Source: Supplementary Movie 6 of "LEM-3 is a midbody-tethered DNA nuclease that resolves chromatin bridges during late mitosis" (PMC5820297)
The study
The authors film early C. elegans embryos to study how DNA connections between separating chromosomes are dealt with during cell division, and what the nuclease LEM-3 (relative of human Ankle1) does in this.

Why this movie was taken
It tests a combined RNAi treatment. mcm-7 RNAi is partial (feeding bacteria diluted with control bacteria), which mildly impairs DNA replication by lowering a subunit of the replicative helicase. zen-4 RNAi depletes a kinesin-6 motor of the centralspindlin complex, which is needed for midbody formation and cytokinesis. Two panels show the same embryo in greyscale: left, GFP::LEM-3 (the nuclease); right, mCherry::H2B (histone, marks chromatin). Labels give intensity scaling of 0 / 20000. Spinning-disk confocal; the methods state one image every 10 s, but no clock or scale bar is visible in the frames seen. The treatment is identified from the caption and file order, as it is not printed in those frames.

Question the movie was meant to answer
How does chromatin behave during division under this combined treatment, and where, if anywhere, is LEM-3 signal seen?

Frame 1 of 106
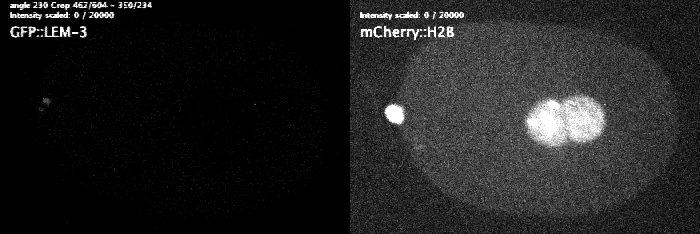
The system is a one-cell C. elegans embryo just before its first mitosis. The egg and sperm pronuclei normally replicate their DNA, meet and move to the cell centre, then break down so that a single spindle can separate both parental chromosome sets. Anaphase is followed by furrow ingression, and centralspindlin, which contains ZEN-4, bundles the central spindle microtubules that mature into the midbody. Partial MCM-7 loss slows replication and may leave sister DNAs linked when they are pulled apart; ZEN-4 depletion should remove the midbody and make cytokinesis fail. The movie therefore asks how chromatin separates, and whether LEM-3 gathers anywhere, when both are impaired.

Here the pronuclei have met but not mixed: two round H2B-filled nuclei abut in the posterior half, taking the polar body chromatin outside the opposite end as marking the anterior. The anterior-side pronucleus, probably maternal, holds dense H2B clumps, while its partner is more evenly filled. Those clumps may be chromosomes condensing out of step, perhaps because of replication stress, or unevenly packaged chromatin left from meiosis. In other embryos maternal chromatin also carries more mCherry::H2B than paternal chromatin (PMC4521082), so brightness alone cannot decide. GFP::LEM-3 is weaker over the pronuclei than in the cytoplasm, fitting its known exclusion from interphase nuclei (PMC11975286); its only distinct signal is small spots near the polar body, possibly a remnant of meiotic division.

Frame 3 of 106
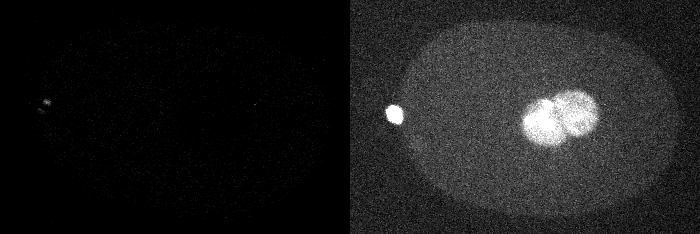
The embryo is starting to centre and turn its joined pronuclei, the step that places the future spindle along the long axis. The pair moves slightly toward the anterior and tilts as a unit, with the posterior-side pronucleus swinging sideways around its partner, while the polar body stays in place, so the whole egg has not simply drifted. In wild-type embryos, dynein pulls on microtubules from the two centrosomes flanking the pronuclear junction; turning this complex brings the centrosomes onto the anterior-posterior axis and the pronuclei side by side across it. Centrosomes and microtubules are unlabelled, so that cause is inferred.

Both pronuclei keep round, sharp outlines and an H2B-poor boundary between them, with no sign that their envelopes have broken down. The dense H2B clumps remain in the anterior-side pronucleus only and are carried along with it. GFP::LEM-3 still shows no enrichment at either pronucleus; only the faint spots near the polar body persist.

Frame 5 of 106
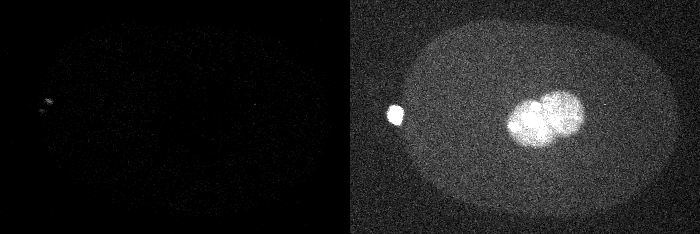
The joined pronuclei are now mainly centring, with little further rotation. Over about 20 s at the stated frame rate, the pair advances steadily toward the anterior and nearly reaches mid-cell, while the line joining the two pronuclei barely turns and still lies close to the long axis. If the unseen centrosomes flank the junction as usual, they still sit across the cell, so most of the rotation that would align the spindle is still to come. In wild-type zygotes, dynein pulling along astral microtubules drives this centring. The steady motion suggests that the machinery still works here, as expected if ZEN-4 acts mainly later, at the central spindle.

In the anterior-side pronucleus, the dense H2B resolves into several separate clumps, one against the envelope. This fits progressing condensation, though the pronucleus may also be turning through the focal plane. Its partner remains mostly even. Both outlines stay smooth, so there is no sign of envelope breakdown, and GFP::LEM-3 remains unenriched at the pronuclei.

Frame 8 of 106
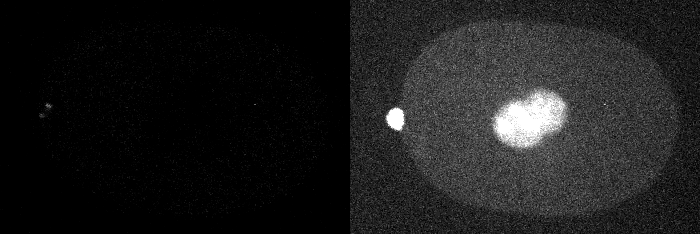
The pronuclear complex is finishing its centring: over about 30 s the joined pronuclei advance in uneven steps, nearly pausing midway, and end slightly anterior of mid-cell. In wild-type zygotes such unsteady motion can reflect a changing balance of dynein pulling on astral microtubules, which is probably the case here too. The line between the pronuclei tilts only a little further from the long axis, so most of the expected spindle-aligning rotation still lies ahead.

The pronuclei now look closer together, and H2B is brighter at their junction, hiding the H2B-poor boundary. The complex has probably tipped so that one pronucleus partly overlaps the other in depth; the notch between them persists, so parental chromatin need not have mixed. The anterior-side pronucleus fills with broader dense patches, consistent with continuing condensation or more chromatin in focus, but saturation hides the detail. GFP::LEM-3 still shows no enrichment at the chromatin, leaving only the spots near the polar body.

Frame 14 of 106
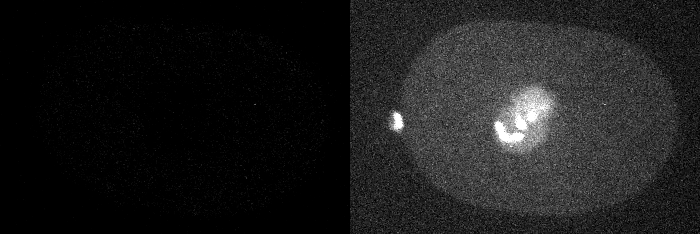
The pronuclei are probably entering nuclear envelope breakdown, with condensed chromosomes emerging as the soluble histone pool escapes. H2B haze declines only gradually at first, then drops sharply in both pronuclei over the last 20 s or so, leaving a bright arc along the edge of the anterior-side pronucleus and compact clumps near the junction. In C. elegans, loss of free nuclear histone is a common sign that envelopes have become permeable. Haze still fills both rounded outlines, so leakage looks incomplete and the parental chromatin is not yet mixed. The partner pronucleus shows few condensed bodies, through delayed condensation or chromosomes lying outside this plane.

Meanwhile the complex stays near mid-cell and rotates steadily, its joining line steepening by roughly 30° toward transverse, as spindle alignment requires.

GFP::LEM-3 does not gather on the emerging chromosomes. Its polar body spots vanish while polar body H2B shrinks, so a focus shift may explain their loss.

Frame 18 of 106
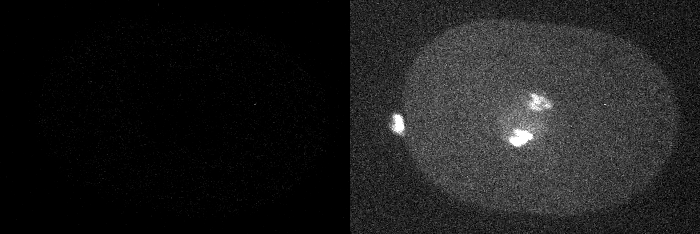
The embryo completes most of its envelope permeabilisation and enters prometaphase with the parental chromosomes still apart. Within about 20 s, the H2B haze in both pronuclei falls steeply, then fades to a faint residue between two compact chromatin groups, as expected when free histone escapes. The anterior-side set draws in from an arc along its envelope to a dense clump, while its partner resolves into several dimmer bodies, so its chromosomes were condensing late or were hidden by haze and focus. Spindle microtubules probably gather both sets, but they are unlabelled.

The groups lie mostly across the long axis, each matching one pronucleus, and no shared plate preceded them, so this is not anaphase. In wild-type zygotes, remnant membranes between the pronuclei can delay mixing until metaphase, so the gap alone need not be a defect.

GFP::LEM-3 shows no enrichment on either set. Its polar body spots stay absent, but polar body H2B recovers only partly and is still smaller than when the spots faded, so a focus shift can still explain their loss.

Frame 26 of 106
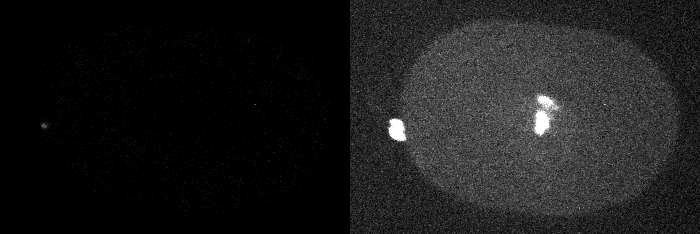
The embryo gathers most of its chromosomes into a metaphase-like plate, but one parental set lags in joining it. Over roughly 80 s, the anterior-side set first loosens into several bodies, then stretches toward its partner and packs into a smooth bar lying across the long axis, as expected when kinetochore microtubules align chromosomes. The partner set, probably paternal, moves much less; it now nearly touches the bar but stays dimmer, keeps changing shape and ends skewed toward the posterior. Its chromosomes may be incompletely condensed or attached after poor replication: in other C. elegans embryos condensation needs replicated DNA (PMC4521082). Dimness alone is weak evidence, because paternal chromatin carries less mCherry::H2B in that work, and part of the set may lie out of focus. The last H2B haze disappears early, so free histone has dispersed.

Late on, both sets drift slightly posteriorly, perhaps the start of normal spindle displacement. No sister masses separate, so anaphase has not begun.

GFP::LEM-3 remains unenriched on the chromosomes. Its polar body spot returns as polar body H2B enlarges, so focus remains the simplest explanation for its earlier loss.

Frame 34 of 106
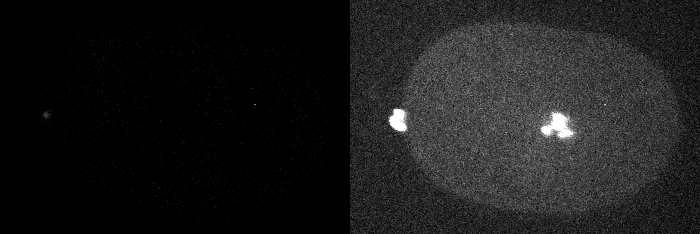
The embryo completes one shared plate, then enters anaphase unevenly: one part of the chromatin separates while the rest stays joined. Over about 30 s the lagging set bends onto the bar and merges with it, leaving one small anterior straggler that soon disappears. This suggests that at least some of its chromosomes could attach to microtubules. The plate moves posteriorly, like normal spindle displacement.

The end formed by the lagging set then broadens. Over the last 20 s or so, the opposite end, formed by the anterior-side set, splits into two lobes along the long axis, the direction of spindle pulling. Both stay connected to a large central mass where the lagging set joined. Its sister DNAs are probably still linked by incomplete replication, though poor attachment or merotelic attachment could also hold them back. In other partially MCM-7-depleted embryos, bridges sometimes form on paternal chromatin alone (PMC4521082), which would fit this split if the lagging set is paternal. ZEN-4 loss is a less likely cause this early.

GFP::LEM-3 shows no enrichment on the connected chromatin; only its faint polar body spot fades and returns.

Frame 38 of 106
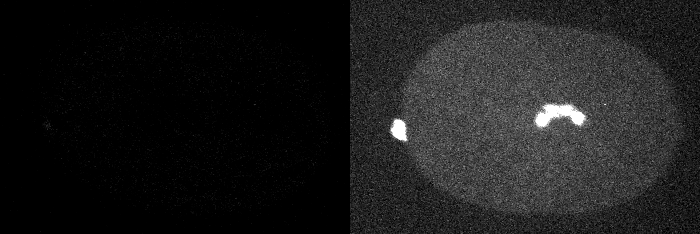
The embryo pulls its chromatin further toward the two poles, but the late-separating part stretches into a thick bridge instead of parting. Over about 40 s the two lobes roughly double their spacing along the long axis, quickly at first and then more slowly, while the compact mass between them is drawn out into a broad arch. By the end this arch has two shoulders, so its sister chromosomes may be starting to separate while still linked. A brief H2B dimming is probably a focus shift, since the bridge returns intact.

The spindle therefore pulls on both sides, which makes complete attachment failure unlikely. Unreplicated or entangled sister DNA after MCM-7 depletion fits best, though merotelic attachments remain possible. The slowing may reflect resistance from the bridge, but normal anaphase movement also slows.

No furrow indents the cell outline yet, so ZEN-4's cytokinetic role is still untested. GFP::LEM-3 shows no enrichment along the bridge.

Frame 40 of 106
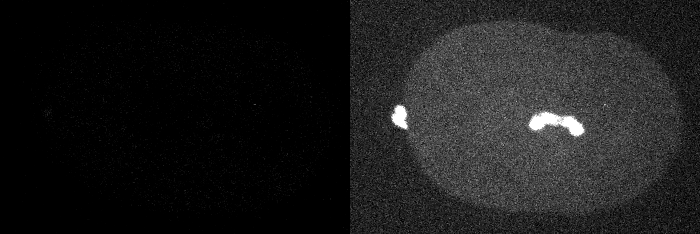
The embryo begins cytokinesis while its sister chromatin is still joined. The cortex, smooth 20 s earlier, now indents on one side, roughly level with the middle of the bridge. This is probably the start of an actomyosin furrow placed by spindle cues. In other zen-4-depleted embryos, furrows form but later regress, so this start does not argue against ZEN-4 loss.

The bridge meanwhile thins and dims at its centre as H2B consolidates into anterior and posterior masses. More of the late-separating DNA is therefore moving toward each pole, but a weaker H2B link remains and the whole figure lengthens only about 10%. Linked, under-replicated sisters still fit best. The posterior mass swings sideways first and the anterior one follows, a rocking that resembles the wild-type anaphase spindle oscillation driven by cortical dynein, so pulling probably continues.

GFP::LEM-3 shows no enrichment on the bridge or at the furrow.

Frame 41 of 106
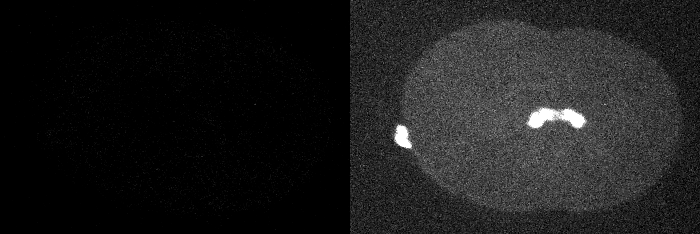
The embryo deepens its cleavage furrow while the sister chromatin stays bridged. Over about 10 s, the one-sided notch sharpens across from the bridge, and a shallow indentation begins on the opposite side. Lopsided ingression like this is also normal in wild-type zygotes, and ZEN-4-depleted embryos can furrow partway, so the later outcome remains the real test.

The posterior H2B mass swings back level with its partner, continuing the spindle rocking, but the figure barely lengthens. The dim, thin centre still joins the two masses, so the linked DNA has not visibly resolved, although further spindle elongation may simply be slow here.

The polar body slides sideways along the anterior surface by several micrometres while the cell outline largely holds its place. It was probably carried by cortical flow or the chiral rotation of the cortex known from wild-type zygotes at this stage, though it could be only loosely attached.

GFP::LEM-3 shows a first, very faint rise over the middle of the bridge, about 80 s after anaphase onset; one frame cannot establish recruitment. Nothing gathers at the furrow.

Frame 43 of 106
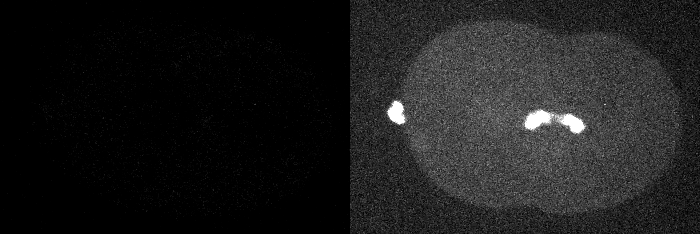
The embryo keeps stretching its sister chromatin slowly while cytokinesis advances only a little. Over about 20 s the H2B figure lengthens by roughly 5% and the mass centres separate by about a tenth, mainly because the anterior mass moves outward, while the posterior mass swings sideways. The link between them grows longer and dimmer but stays continuous, so the spindle is probably still drawing DNA out of the bridge without freeing it.

The furrow now indents both sides more clearly. The first notch broadens rather than cutting in, while the later one deepens at a more anterior position, leaving a slanted division zone. It is still shallow, too early to show whether ZEN-4 loss makes it fail.

The polar body barely moves, then jumps about 4 µm within 10 s. That seems too fast for cortical flow, so my earlier explanation weakens; loose attachment is likelier.

GFP::LEM-3 flickers beside the polar body, and a very faint patch now stands above the cytoplasm at the spindle midzone, across the middle of the bridge, in successive frames. LEM-3 therefore probably begins to collect between the separating masses even with ZEN-4 targeted, as a diffuse patch without a bright dot. In other embryos it also appears at the spindle midzone before gathering at the midbody (PMC11975286).

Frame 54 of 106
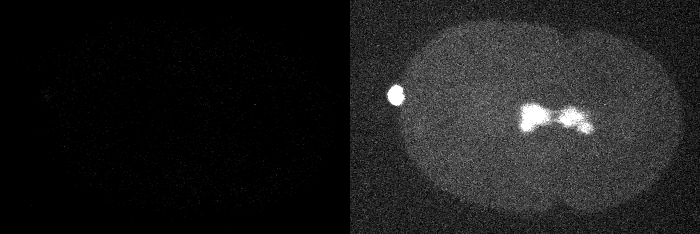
The embryo appears to be leaving mitosis with its sister chromatin still joined. Over about 110 s both H2B masses swell, and late on their edges soften and become lobed, as expected when chromosomes decondense and nuclei start to re-form; the envelope is unlabelled. The figure lengthens by about a fifth, but the mass centres move apart only about half that distance, so swelling explains part of the gain. A narrow H2B waist persists, suggesting that mitotic exit did not wait for the linked DNA to resolve.

The visible notches deepen modestly on both sides during the first half, then stall and perhaps relax slightly. This fits weakened cytokinesis after ZEN-4 loss, although membranes pressed together inside the notches would not show without a membrane label, and lasting regression is not yet shown.

GFP::LEM-3 persists at the spindle midzone as a faint band lying across the bridge, clear for roughly the first 90 s and fading into the background by the end. So LEM-3 is weakly recruited to the region of linked DNA, perhaps by residual ZEN-4 or by midzone proteins that do not need it. The band does not tighten into the bright dot that LEM-3 forms at the midbody of embryos with ZEN-4 intact, which points to a failure of midbody assembly. Elsewhere LEM-3 flickers only beside the polar body, which shifts back and forth along the anterior surface, supporting loose attachment.

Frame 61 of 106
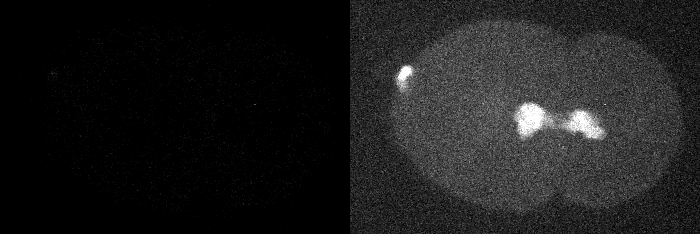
The embryo draws its two chromatin masses further apart, but the DNA between them still does not come free. Over about 70 s the mass centres separate by roughly a quarter more, mostly because the posterior mass moves outward, and the H2B bridge lengthens and thins. It nearly disappears late on, then returns across the gap within about 10 s, so it probably left focus and was not cut. Renewed spindle elongation could explain the stretching, since losing ZEN-4 weakens the central spindle that normally resists cortical pulling; reshaping of the dividing cell may also contribute.

The notches deepen slightly on both sides while the posterior half rounds up, so my suggestion that the furrow was relaxing was premature. They remain far from the bridge, but unlabelled membrane could extend further in, and failure is not yet shown. The masses alternate between compact and lobed, so decondensation is less certain than I implied.

GFP::LEM-3 leaves only a weak, intermittent trace at the midzone, late in this interval, and still forms no dot there. In embryos with an intact midbody a bright dot forms about 4-7 min after anaphase onset, and this embryo is now more than 4 min past it. LEM-3 also flickers beside the shifting polar body.

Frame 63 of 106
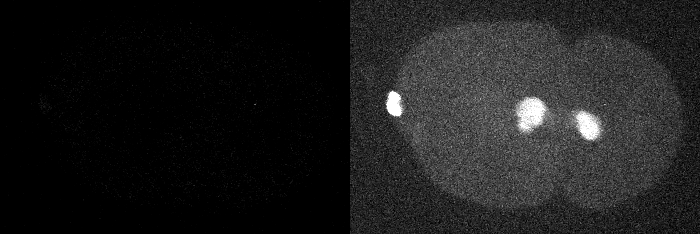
The embryo's chromatin link becomes hard to see, but this is not convincing evidence that the sister DNA has been freed. Within about 10 s the H2B bridge fades to a faint trace, strongest beside the anterior mass, and the posterior mass loses its bridge-facing lobe. The mass centres seem to separate by about a tenth and then stop, without the sustained outward movement that released tension might produce; losing the inner lobe from view would itself shift the measured centre.

The polar body blurs as the bridge fades, then returns sharp about 10 s later, further along the anterior surface and slightly outward. Movement in depth or rolling of the embryo is therefore likely. Because the bridge stays faint after the polar body sharpens, however, real thinning or breakage remains possible.

The notches barely change, so failure after ZEN-4 loss is still unproven; membranes are unlabelled, and closely pressed inner membranes could be missed. GFP::LEM-3 disappears and returns with the polar body, favouring focus changes there, and the weak midzone trace falls close to background as the bridge fades, so no strong local LEM-3 signal accompanies its disappearance.

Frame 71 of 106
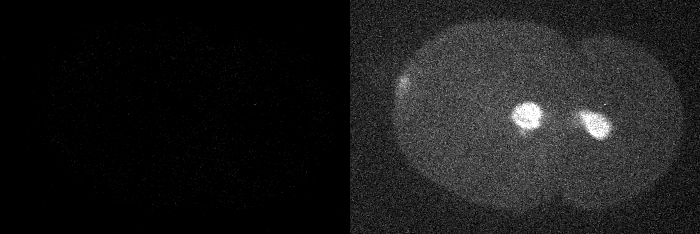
The embryo still seems to hold its two chromatin masses on a stretched tether while they edge apart. Over about 80 s their centres separate by roughly 15-20%, unevenly and mostly through outward movement of the posterior mass. Both stay displaced toward the division plane instead of sitting centrally in their halves, as other embryos with chromatin bridges often show. The faint link vanishes and reappears, and the posterior mass regains a pointed lobe facing its partner. The earlier loss of that lobe was therefore probably a focus change. Such tapering fits DNA under tension, but broken bridge ends could also look this way.

The two halves remain rounded with notches at both sides, neither clearly deepening nor regressing. A weak edge in the cytoplasmic H2B haze runs inward from one notch toward the gap between the masses, so membrane may reach further in than the outline shows, though out-of-focus chromatin glow could also give such an edge.

GFP::LEM-3 flickers faintly beside the polar body, which itself moves in and out of focus, and shows no clear enrichment and no dot between the masses.

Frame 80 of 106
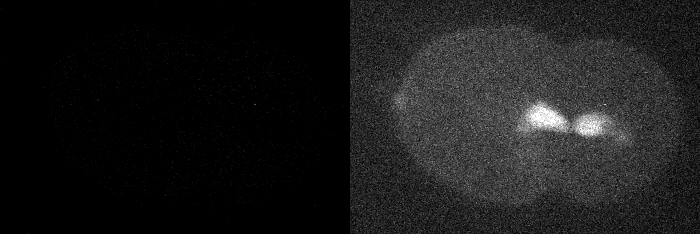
The embryo's two chromatin masses now nearly meet across the division plane, so the sister DNA is probably still linked, although the sudden approach is probably not a real recoil. For about 70 s the spacing first dips and recovers, then grows by roughly 15% overall, while the posterior mass alternates between rounded and elongated. Within the next 20 s the anterior mass extends a tapered H2B arm toward its partner, the posterior mass's brightest part shifts toward the division plane, leaving a dim tail outward, and the apparent spacing falls by about 40%.

The polar body blurs almost out of view at the same time, the embryo outline shrinks slightly and softens, and faint H2B remains where both masses lay. The imaging plane has therefore probably moved onto inner parts of the chromatin, exposing the bases of the bridge. A stretched bridge could also pull the masses back as spindle forces decline, but that would be unexpectedly fast.

The notches become shallower and softer together with this change. That could be the first furrow regression expected after ZEN-4 loss, but the focus shift leaves it unproven. GFP::LEM-3 shows no enrichment at the near-contact, only faint flicker when the polar body is sharp.

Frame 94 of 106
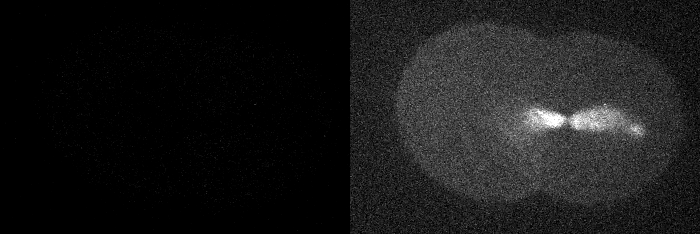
The embryo's two chromatin masses remain drawn to points that face each other across the division plane, so the sister DNA is probably still tethered. Over about 140 s the small gap between the points widens slightly, then narrows almost to contact. The posterior mass fills its dim outward tail and becomes a long, softly even H2B body with a small terminal lobe, probably a misshapen nucleus with decondensing chromatin. The anterior mass first broadens outward, then shrinks to a wedge beside blurred H2B, so part of it has probably left focus. This again favours a change of imaging plane over inward recoil.

The waist lies roughly in line with the notches, and a faint cytoplasmic edge runs inward from one of them. Membrane may therefore pinch the chromatin; the notches fluctuate, so furrow regression remains unproven.

GFP::LEM-3 shows no enrichment at the waist; the lone dot near the posterior chromatin is a fixed camera pixel. Without a visible midbody, this cannot yet be tied to ZEN-4 loss.

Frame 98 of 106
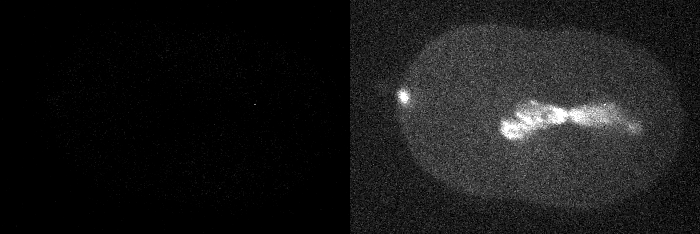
The embryo still holds its two chromatin masses as one tethered figure, and its division notches are probably flattening, as expected if the furrow regresses after ZEN-4 loss. Over about 40 s H2B first dims and blurs, then returns as the polar body sharpens, so the plane has shifted. The notches and the inward cytoplasmic edge fade during this shift, leaving an almost smooth oval. Focus could explain that alone, but clear notches accompanied a sharp polar body earlier, which favours some real regression.

The anterior chromatin regains its outer part, now a lobed body with an end lobe like its partner's, so its wedge shape was indeed a focus effect. H2B now appears nearly continuous through the narrow waist, strengthening the case for linked DNA. Its clumps may be a misshapen nucleus or chromosomes recondensing for the next mitosis.

GFP::LEM-3 shows no enrichment at the waist. It is absent at the polar body too, but the polar body H2B is still much smaller than when LEM-3 spots were visible there, so incomplete return to focus may explain that absence.

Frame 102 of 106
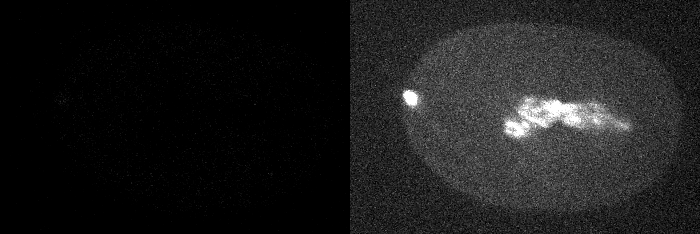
The embryo is probably losing its cleavage furrow, and its two chromatin masses are rejoining as the constriction between them opens. Over about 40 s the last shallow notches smooth away and the H2B waist widens step by step, until a broad, bright region replaces the pinch. This order fits membrane or contractile cortex squeezing the chromatin and then relaxing, the regression expected without ZEN-4. Because the polar body stays sharp throughout, focus loss is a weaker explanation than before, although its slight enlargement and inward shift leave some tilt or rolling possible.

The H2B figure also shortens by about a tenth and becomes clumpier, perhaps through relaxed tension and chromosomes recondensing for another cycle. The overlap supports persistent contact but cannot itself prove uncut DNA, since separated masses could also come together once the furrow opens.

GFP::LEM-3 shows no enrichment at the former waist; only a very faint patch lies near the polar body.

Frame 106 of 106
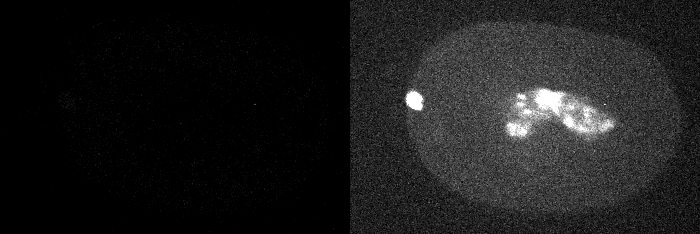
The embryo is probably condensing its chromatin for another mitosis without having divided. Over about 40 s, H2B sharpens from soft lobes into separate small bodies in the anterior part and bright clumps along the edge of the posterior part, with dimmer chromatin between. This strengthens recondensation over a merely misshapen nucleus, and at roughly 12 min after anaphase onset the timing suits a next cycle. Much of the sharpening comes in the last 10 s, however, so a small focus change may contribute.

The whole figure shortens by a further tenth or so and bends into an arch, with its densest H2B still at the former waist. The two masses therefore remain together in one apparently undivided cell: the outline stays a smooth oval, supporting furrow regression after ZEN-4 loss.

GFP::LEM-3 shows no enrichment on this chromatin, where it is if anything weaker than in the cytoplasm; only a faint patch returns at the polar body. After its brief, faint midzone band, LEM-3 has formed no lasting dot. In the study's mcm-7-depleted embryo with ZEN-4 not targeted (Movie 3), YFP::LEM-3 gathers as a bright dot on the bridge. The contrast fits LEM-3 needing ZEN-4 or the midbody to concentrate, though the tags differ and the signal here is very weak.

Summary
In a C. elegans zygote, the spindle separates both parental genomes, and centralspindlin then helps complete the furrow and build a midbody. Assuming 10 s per frame, the joined pronuclei centred and rotated (0-2 min) and lost most nuclear H2B haze by about 3 min, probably at envelope breakdown. One parental set joined the plate late. Anaphase began at about 5 min but was uneven: part of the chromatin split while the rest stretched into a thick bridge, as expected if partial MCM-7 loss left sister DNAs linked. A furrow appeared at about 6.5 min and notched both sides, while a faint GFP::LEM-3 band lay across the spindle midzone for about 2 min and faded without forming a dot. The bridge thinned and repeatedly left and re-entered view. The two masses stayed near the division plane and appeared as one figure late. The notches smoothed away by about 17 min and the chromatin waist widened, which suggests furrow regression after ZEN-4 loss. By 17.5 min H2B formed discrete bodies, probably recondensing for another mitosis in one undivided cell.

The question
The movie answers this partly. Chromatin separates incompletely: H2B bridges the masses in frames 34-61 (frame 41 is clearest), becomes faint or intermittent in frames 63-78, and is one figure in frames 98-106. Focus changes prevent proof that the DNA stayed uncut throughout. The smooth outline in frames 102-106 supports failed cytokinesis. GFP::LEM-3 is not enriched on the main chromatin masses or the furrow. It does form a very faint band at the midzone, over the bridge, in frames 41-52, with a weak trace to about frame 62, plus intermittent spots near the polar body (frames 1-11, 24-34 and later). It never forms the bright midbody dot seen on the bridge of the study's mcm-7-depleted embryo with ZEN-4 not targeted (Movie 3, YFP tag). This fits weak early recruitment but failed concentration without ZEN-4 or a midbody. One embryo with no midbody marker, unmeasured ZEN-4 depletion and very weak LEM-3 signal cannot establish it.

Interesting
1. The anterior-side, probably maternal, pronucleus showed dense H2B clumps first, and its partner joined the plate late and seemed to supply the bridge (frames 1-38). Movie 3 shows similar early clumps in one pronucleus. In other partially MCM-7-depleted embryos, bridges can form on paternal chromatin alone, and maternal chromatin carries more mCherry::H2B (PMC4521082), so part of the brightness difference may be labelling. I am moderately sure of the asynchrony, less of its cause. Test: image z-stacks with PCN-1 (PCNA) and parent-specific histone labels, with and without mcm-7 RNAi.

2. The faint LEM-3 midzone band began about 80 s after anaphase onset, yet never tightened into a dot. LEM-3 is known to reach the midzone before the midbody (PMC11975286), so loading and concentration may be separate steps, or some ZEN-4 may remain. I am fairly sure the band is real, unsure of its cause. Test: co-image ZEN-4, AIR-2 and tubulin with brighter LEM-3 scaling in graded zen-4 depletion.

3. The embryo apparently proceeded to recondensation about 12 min after anaphase onset despite the bridge, so linked DNA may not halt the cell cycle. In other work, mild mcm-7 RNAi gave occasional bridges without checkpoint activation (PMC4521082). I am moderately sure; focus may exaggerate the clumping. Test: follow nuclear envelope and cyclin B reporters, with and without checkpoint kinases ATL-1 and CHK-1.

